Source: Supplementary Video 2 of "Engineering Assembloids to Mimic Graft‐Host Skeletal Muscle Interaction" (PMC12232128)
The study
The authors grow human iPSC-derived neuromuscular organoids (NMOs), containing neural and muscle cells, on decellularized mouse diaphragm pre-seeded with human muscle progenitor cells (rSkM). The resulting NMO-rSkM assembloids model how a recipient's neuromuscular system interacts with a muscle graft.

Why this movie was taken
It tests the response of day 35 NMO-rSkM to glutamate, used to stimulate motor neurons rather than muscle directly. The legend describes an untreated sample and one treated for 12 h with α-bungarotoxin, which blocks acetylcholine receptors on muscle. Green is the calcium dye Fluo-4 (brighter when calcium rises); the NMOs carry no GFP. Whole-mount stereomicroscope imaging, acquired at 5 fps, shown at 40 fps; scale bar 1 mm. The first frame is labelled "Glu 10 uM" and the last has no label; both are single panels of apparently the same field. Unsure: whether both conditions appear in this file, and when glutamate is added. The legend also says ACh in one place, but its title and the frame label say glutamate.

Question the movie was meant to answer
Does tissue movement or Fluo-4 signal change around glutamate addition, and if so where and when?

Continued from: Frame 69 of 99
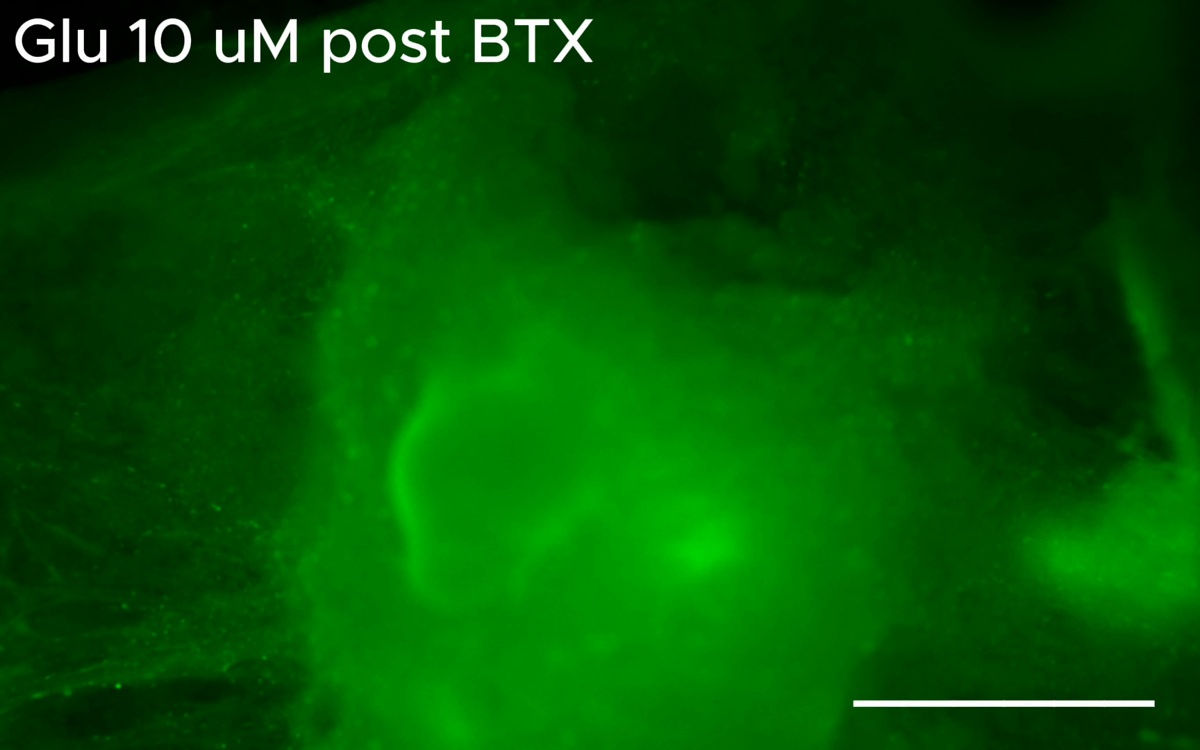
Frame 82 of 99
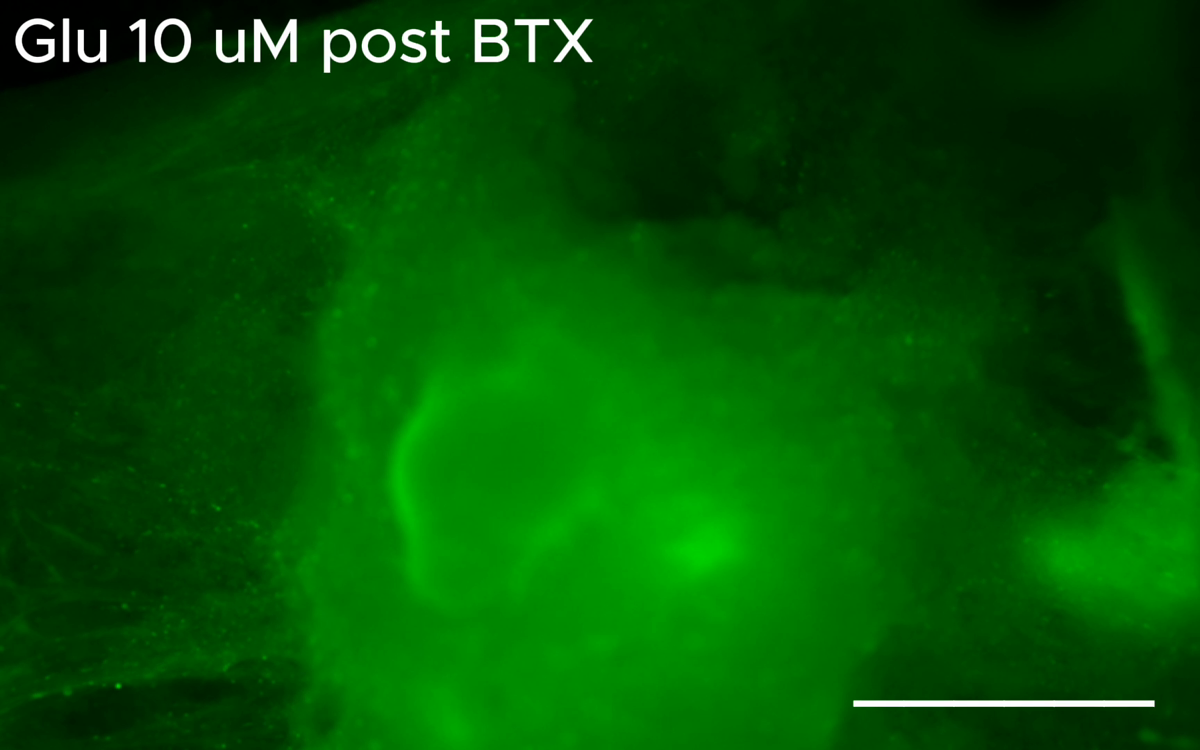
The toxin-treated assembloid keeps firing in scattered single processes. The process that lit earlier fades over about a second at 5 fps, and at frame 73 a long, straight one beside the flanking mass brightens and is mostly dark again within two or three frames. Shorter segments and strands on the other side of the central mass follow at frames 77 and 80–81. Each event traces a thin line and none spreads into its surroundings.

Landmarks in the sheet and at the borders of both masses stay put, so no muscle visibly shortens, and no broad calcium rise develops over about 5 s since the cut. The untreated flank and crown had brightened and begun to fade over a similar stretch.

Cells therefore remain excitable, so a dead or unloaded tissue does not explain the missing broad rise. Brief signals along long, thin processes fit neurites that fire while neuromuscular transmission is blocked, although thin myofibres or glia are not excluded. Scattered, unsynchronized timing also looks more spontaneous than evoked by one dose of glutamate. Block of nicotinic receptors is a plausible reason for the lost coordinated response, but not shown.

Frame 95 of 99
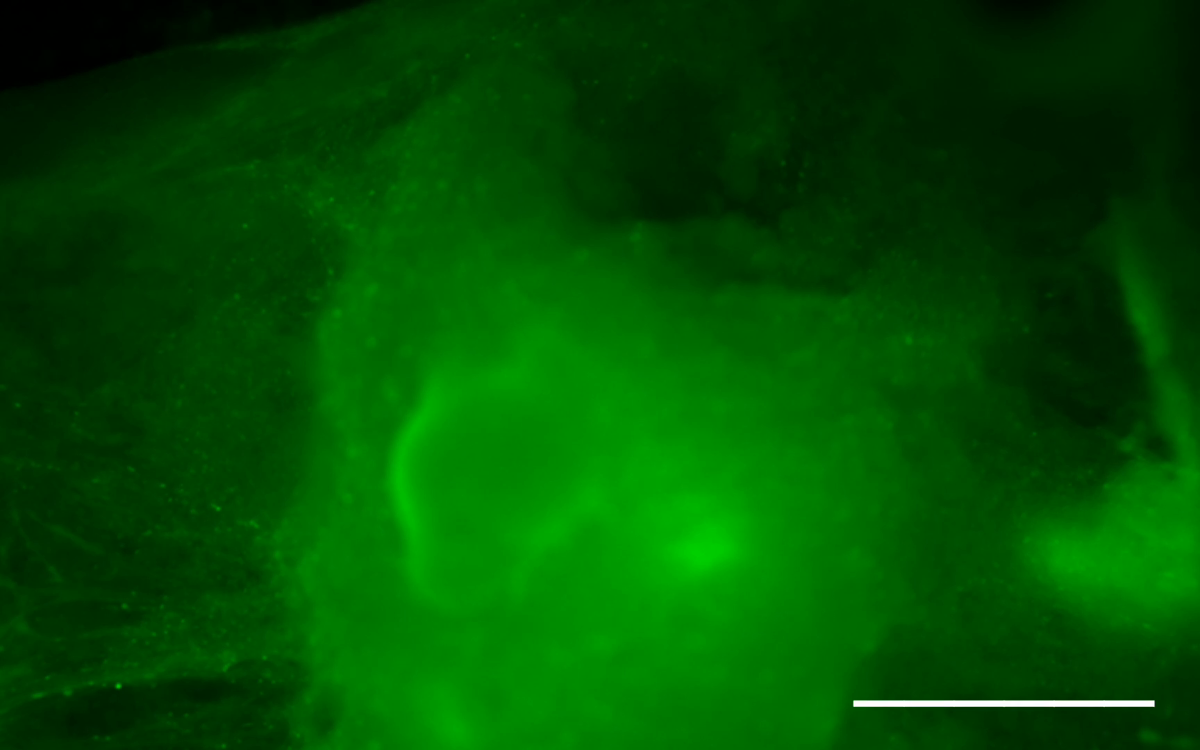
The toxin-treated assembloid produces its clearest single-cell signal here: at frame 87 a curved process with a side branch lights over roughly 0.8 mm of the sheet beside the central mass. Its far end fades first, and the part nearer the mass is still raised one frame later. A branched outline suits a neurite or a glial process better than a parallel-sided muscle fibre. At frame 94 the long process beside the flanking mass fires again, along the same track as at frame 73, about 4 s earlier at 5 fps, so this is repeated activity in one structure and not random flicker.

Neither event moves the surrounding sheet, and no broad calcium rise follows. Neurons or glia thus appear able to signal while muscle stays still, which is what block at muscle acetylcholine receptors predicts. Without a cell marker the identity is only probable, and repeated firing may be spontaneous.

The glutamate label ends without a tissue response, after the same number of frames as in the untreated segment, so its end tells us little about the drug. All these times assume each frame was one acquisition; if frames were skipped, the real durations are longer.

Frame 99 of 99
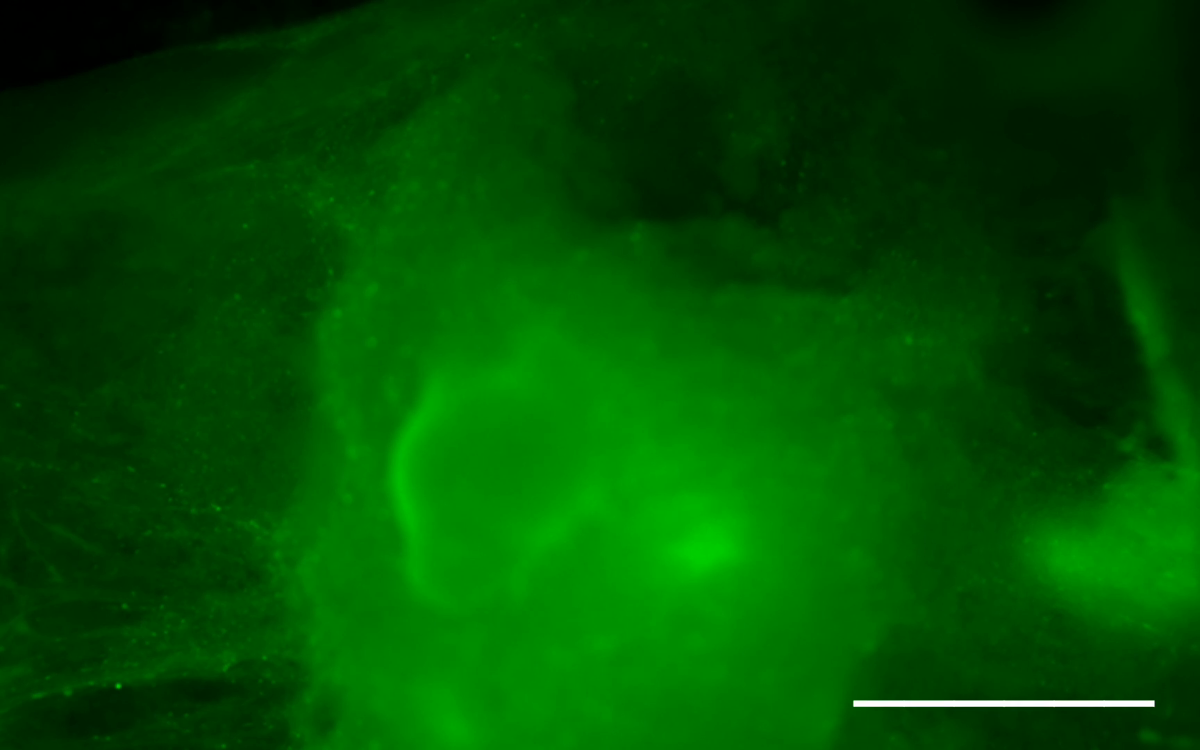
A last long process fires as the recording ends. At frame 99 a thin, slightly beaded line spanning roughly 0.8 mm of sheet brightens toward the central mass, locally by nearly a tenth, having been dark one frame earlier. Its shape follows a strand, so noise is unlikely, but one frame cannot show how long the signal lasts. The rim, the borders and the strands hold position, so no late contraction appears.

This fits muscle acetylcholine receptors staying occupied, since α-bungarotoxin leaves them only over hours to days, while neurites or other thin cells keep firing. The final contrast is between a broad untreated calcium rise accompanied by a small tissue shift, and scattered single-process signals without movement after toxin. That is compatible with glutamate driving muscle through acetylcholine in the untreated tissue.

It does not prove it, because the active processes are unidentified and their timing is not tied to glutamate. Staining them for neuronal and muscle markers would show who is firing, and direct depolarization, for example with potassium, would show whether the blocked muscle can still shorten.

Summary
In this assembloid, glutamate should excite motor neurons, whose acetylcholine would then open nicotinic receptors on muscle and trigger calcium release and shortening. Times assume each frame is one acquisition at 5 fps. In the first segment, presumably untreated, the tissue was quiet until about 1.6 s (frame 9). Fluo-4 then rose within one frame in a patch of sheet and along the flank of the central mass, probably organoid, while the tissue shifted by about 5–8 µm. The sheet recovered within about 0.6 s and the flank within about 2 s. Cells along the crown climbed more slowly, gaining 10–15% by about 4.2 s (frame 22), and were still about 3% raised at 10.8 s (frame 55). At 11 s (frame 56) the recording cuts to probably the same assembloid after toxin. Until 19.6 s (frame 99) it showed no broad rise and no movement, but fine strands brightened at frame 60 and long single processes lit at frames 68, 73, 87, 94 and 99.

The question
Yes, in the first segment both change, at frame 9. Calcium rises in the upper sheet and the flank, then the crown. Tissue on both sides of the sheet patch moves toward it, and the edge beside the flanking mass shifts about 6–7 µm and stays there. This looks like a small contraction, though fluid disturbed by drug addition could contribute. After toxin neither the broad rise nor the shift occurs; only thin processes flicker. The contrast fits nicotinic block of nerve-driven muscle with other cells still active, but rests on one assembloid. Glutamate's arrival is unmarked here. In another glutamate recording from the study the label appears after an unlabelled baseline and calcium rises about nine frames later, close to the eight-frame delay here, which favours an evoked response without proving it. In the companion acetylcholine recording of apparently the same assembloid, a large calcium rise and tissue movement also disappeared after toxin, supporting effective receptor block.

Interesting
First, the response has a fast and a slow part: the sheet recovers within a second, whereas the crown peaks over 2 s later and declines for several seconds. Muscle could carry the fast part, and neurons, glia or slowly recruited muscle the slow one. Confidence is moderate for the timing and low for cell type; cell-specific calcium reporters, glutamate antagonists and tetrodotoxin would help.

Second, thin processes up to about 0.8 mm long fire after toxin, one of them branched and another twice along the same track. They may be neurites: in a related human culture, curare abolished muscle calcium but spared neurons [PMC10730704]. Confidence is high that they occur, low to moderate that they are neural; staining afterwards and tetrodotoxin would test it.

Third, the displaced edge does not return while calcium falls in the sheet. Sustained tension or passive resettling could explain it. Confidence is low; a vehicle-only addition recorded for longer would separate them.

